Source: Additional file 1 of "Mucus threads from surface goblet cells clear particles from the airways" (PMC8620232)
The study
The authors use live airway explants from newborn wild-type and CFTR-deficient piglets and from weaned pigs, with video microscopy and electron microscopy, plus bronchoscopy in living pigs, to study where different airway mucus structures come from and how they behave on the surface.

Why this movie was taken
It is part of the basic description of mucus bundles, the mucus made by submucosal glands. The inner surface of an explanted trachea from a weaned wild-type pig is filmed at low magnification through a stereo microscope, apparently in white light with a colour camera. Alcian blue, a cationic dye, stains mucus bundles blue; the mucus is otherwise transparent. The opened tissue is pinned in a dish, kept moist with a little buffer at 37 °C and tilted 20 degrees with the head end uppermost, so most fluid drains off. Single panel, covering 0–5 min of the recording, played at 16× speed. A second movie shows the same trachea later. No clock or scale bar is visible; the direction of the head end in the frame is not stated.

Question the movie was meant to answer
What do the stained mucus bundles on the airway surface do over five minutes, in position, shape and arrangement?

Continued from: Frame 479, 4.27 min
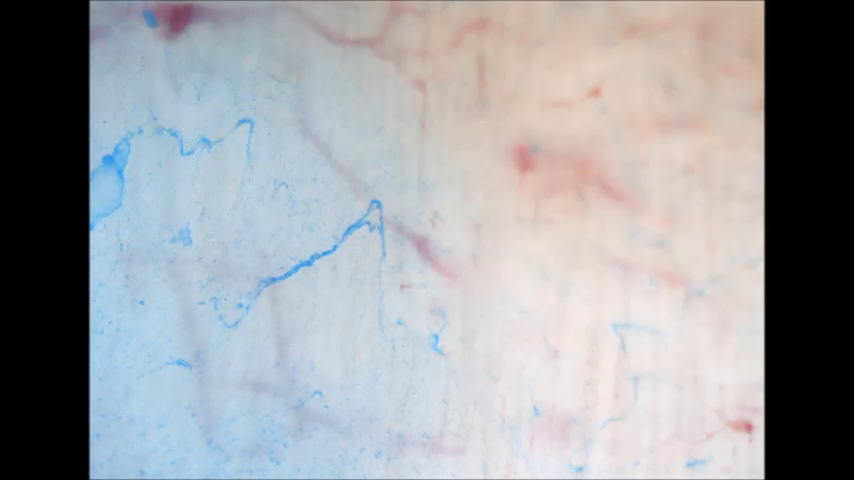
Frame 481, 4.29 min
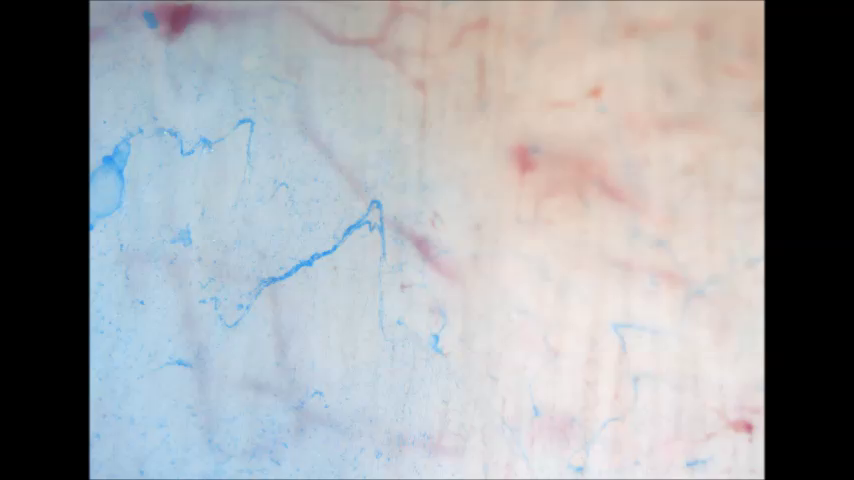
The mucus did not measurably move in this interval of about one second. The bundle keeps its line from the large inverted V to the neighbouring hook's corner, the remnant of the former arch stays close beneath the V's bend, and the ring and clump hold position. Absorption of slack is therefore slow here, with no slip or recoil, as expected if cilia, drag and attachments are nearly balanced.

The V's thin tail looks more continuous with its outer arm and keeps its bend at the downstream end, which supports reading it as mucus. It probably still carries some drag from below. Just upstream of the bundle's trailing end, scattered flecks now resolve as a small kinked strand, so some of the apparently loose mucus there may be fine thread that has not been gathered. Detail sharpens across the field, so neither is evidence of new mucus or a new join.

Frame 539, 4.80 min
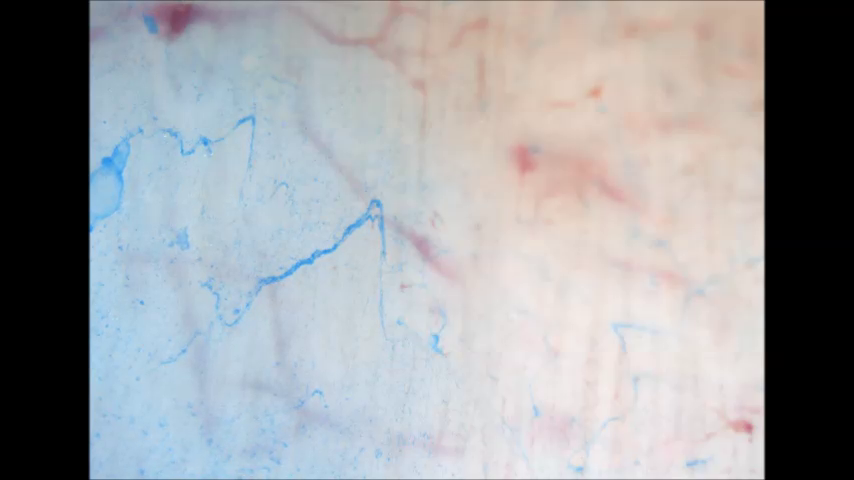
A small, separate strand of mucus downstream of the bundle is now being drawn out toward it. The strand lies still at first. From about 4.46 min its nearer end climbs upstream at a nearly steady pace, slowing only slightly after about 4.63 min, while its far end stays put. The strand lengthens and thins, so existing mucus is probably being unfolded or stretched against a held or dragging end. A short, faint piece climbs ahead of it and now nearly bridges it to the bundle beside the corner, but contact is uncertain. Cilia may be pushing the free end, or a fine thread from the bundle may be pulling it. If that thread is real, the corner may still bear load from below, which weakens my reason for preferring attachment over drag there.

The corner barely creeps upstream. At the bundle's trailing end, a fleck that has been moving upstream meets the strand at about 4.35 min, and together they rise to the kinked strand just upstream, so another piece has been collected. The thick stretch has smoothed slightly, consistent with slack being taken up. The outermost bend of the zigzag beside the ring keeps shifting upstream and sharpens as its arm straightens. The clump still creeps slightly downstream, so the opposing movements persist.

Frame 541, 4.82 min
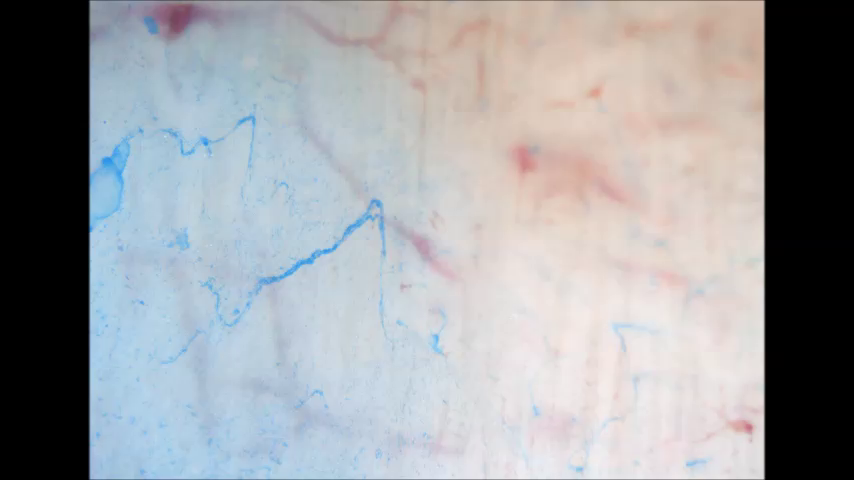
The mucus barely moved in this interval of about one second. The small strand being drawn toward the bundle keeps its far end in place, and its near end is only just farther upstream, about as far as its recent steady pace would take it. One second therefore shows no recoil, slip or break, but it does not show that the stretching has slowed. The bundle's corner, its thick stretch and the large inverted V hold position.

The strand's nearer end now looks more like a small bend than a free tip, resembling the bends that earlier travelled upstream. If so, cilia are probably pushing a loop of existing mucus forward while its far part lags. Faint material still lies between this bend and the bundle, but I cannot follow it as a continuous thread, so the near-bridge I described remains unproven and is little evidence that the corner bears load from below. Detail sharpens across the field, so the crisper strands do not show new mucus.

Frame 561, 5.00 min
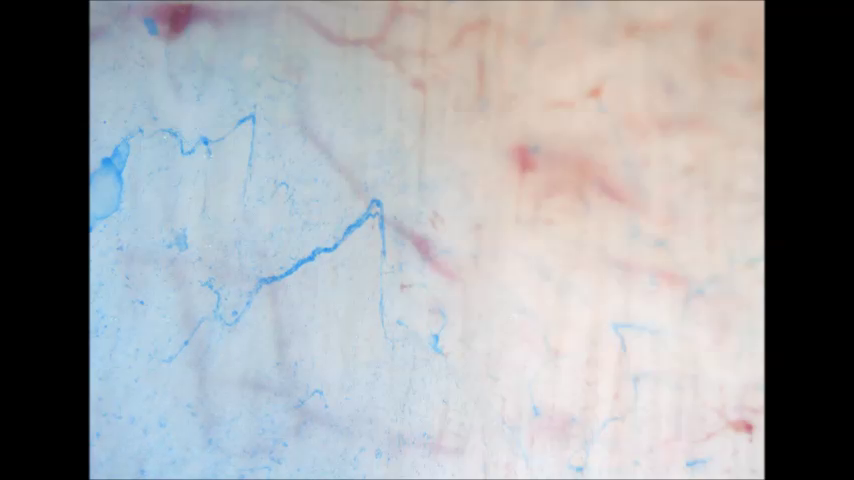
The small strand downstream of the bundle is being pulled taut between a restrained far end and its advancing near end, and it now appears to reach the bundle. Its near end keeps climbing at almost the same pace as before, and the faint piece ahead of it meets the bundle's trailing arm beside the corner at about 4.9 min, closing the gap to within what the image resolves. The strand straightens from a slack curve into a nearly direct line while its far end is drawn in a little at most, so slack is being taken up as the strand is collected. A thread pulling from the bundle is therefore more plausible than when I favoured a pushed loop, but adhesion is unproven and cilia could still drive it.

The corner and the V's bend do not visibly yield, and the ring and clump show no clear further movement. Over five minutes, the mucus has mostly been gathered and straightened between held points rather than cleared. What holds those points, and whether upstream is headward, remain unknown.

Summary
Cilia, mucus elasticity, attachment and fluid drainage probably act together on this tracheal surface, but only the mucus is visible. At 0.00 min stained strands lie scattered as hooks and inverted Vs. Two opposing movements are present from the start: by 0.52 min the ring-like mass and loose clumps have crept downstream while the bend of a small arch has climbed upstream. By 1.32 min strands beside the ring form one zigzag. The arch lengthens as its lower arm lags (1.59 min), nears a held hook and is followed by that hook's arm lifting (2.12 min). A second travelling bend links two hooks by 2.66 min. By 3.20 min their strands form a thick bundle reaching the large V's fixed bend. Another strand is laid alongside by 3.73 min, and a fleck moving downstream is caught on the zigzag. The downstream creep of ring and clump fades, while upstream gathering continues: a small strand is drawn up from about 4.46 min and appears to reach the bundle by 5.00 min. Mucus is thus mostly gathered and tightened. Stained signal increases as the bundle grows; gathering of faint mucus or continued dye uptake could explain this, so new secretion is neither shown nor excluded.

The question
The movie answers this partly. Arrangement changes most: separate hooks and arches (0.00, 1.59 min) become a partly folded chain (2.68 min), then one thicker, straighter bundle (3.75, 5.00 min). Strands stretch, fold, straighten and come together, though adhesion is unproven; piglet bundles are also reported to entangle and gather into thicker ones (PMC5596833). Position changes unevenly: the large V's bend hardly moves, the bundle creeps slowly upstream, and loose masses creep downstream. No large bundle is cleared. The zigzag's outermost bend shifts outward and upstream between about 3.5 and 5.00 min, so not every apparent anchor is permanent. Cause, attachment and headward direction remain unresolved.

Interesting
1. Mucus moves both ways, but size does not decide which. A small fleck creeps downstream while another climbs upstream (4.27 min). In the second movie of this field (13–18 min), two bulky clumps travel upstream about twice as fast as the clump here first crept downstream, while downstream drift has nearly stopped. Cilia therefore probably drive the upstream movement, and early drainage the other. Mark the head end, level or reverse the tilt, and track beads while imaging ciliary beating.

2. The large V's bend holds for five minutes, and it is still there in the later movie, while its neighbours are pulled into line. It may be anchored at a gland duct or to goblet-cell mucus; zigzag bundles have been proposed to be pinned by goblet-cell MUC5AC threads (PMC10661087). Its outer arm, continuing as a thin tail to mucus that stays put downstream (4.27 min), could instead hold it from below. Fixation is clear, the anchor is a guess. Cut that arm, then the strand beside the bend, to see which releases it, and fix the site for electron microscopy and MUC5B/MUC5AC staining.

3. The ring keeps pace with the clump for the first minute, then slows to about a third of its speed by 2.66 min while narrowing toward the adjoining strand (0.00, 5.00 min). A mucus tether may be restraining and deforming it. I am confident of the slowing, moderately confident of the deformation and less so of the tether, because part of the ring lies outside the field. Film the whole ring at higher magnification and sever the connection.

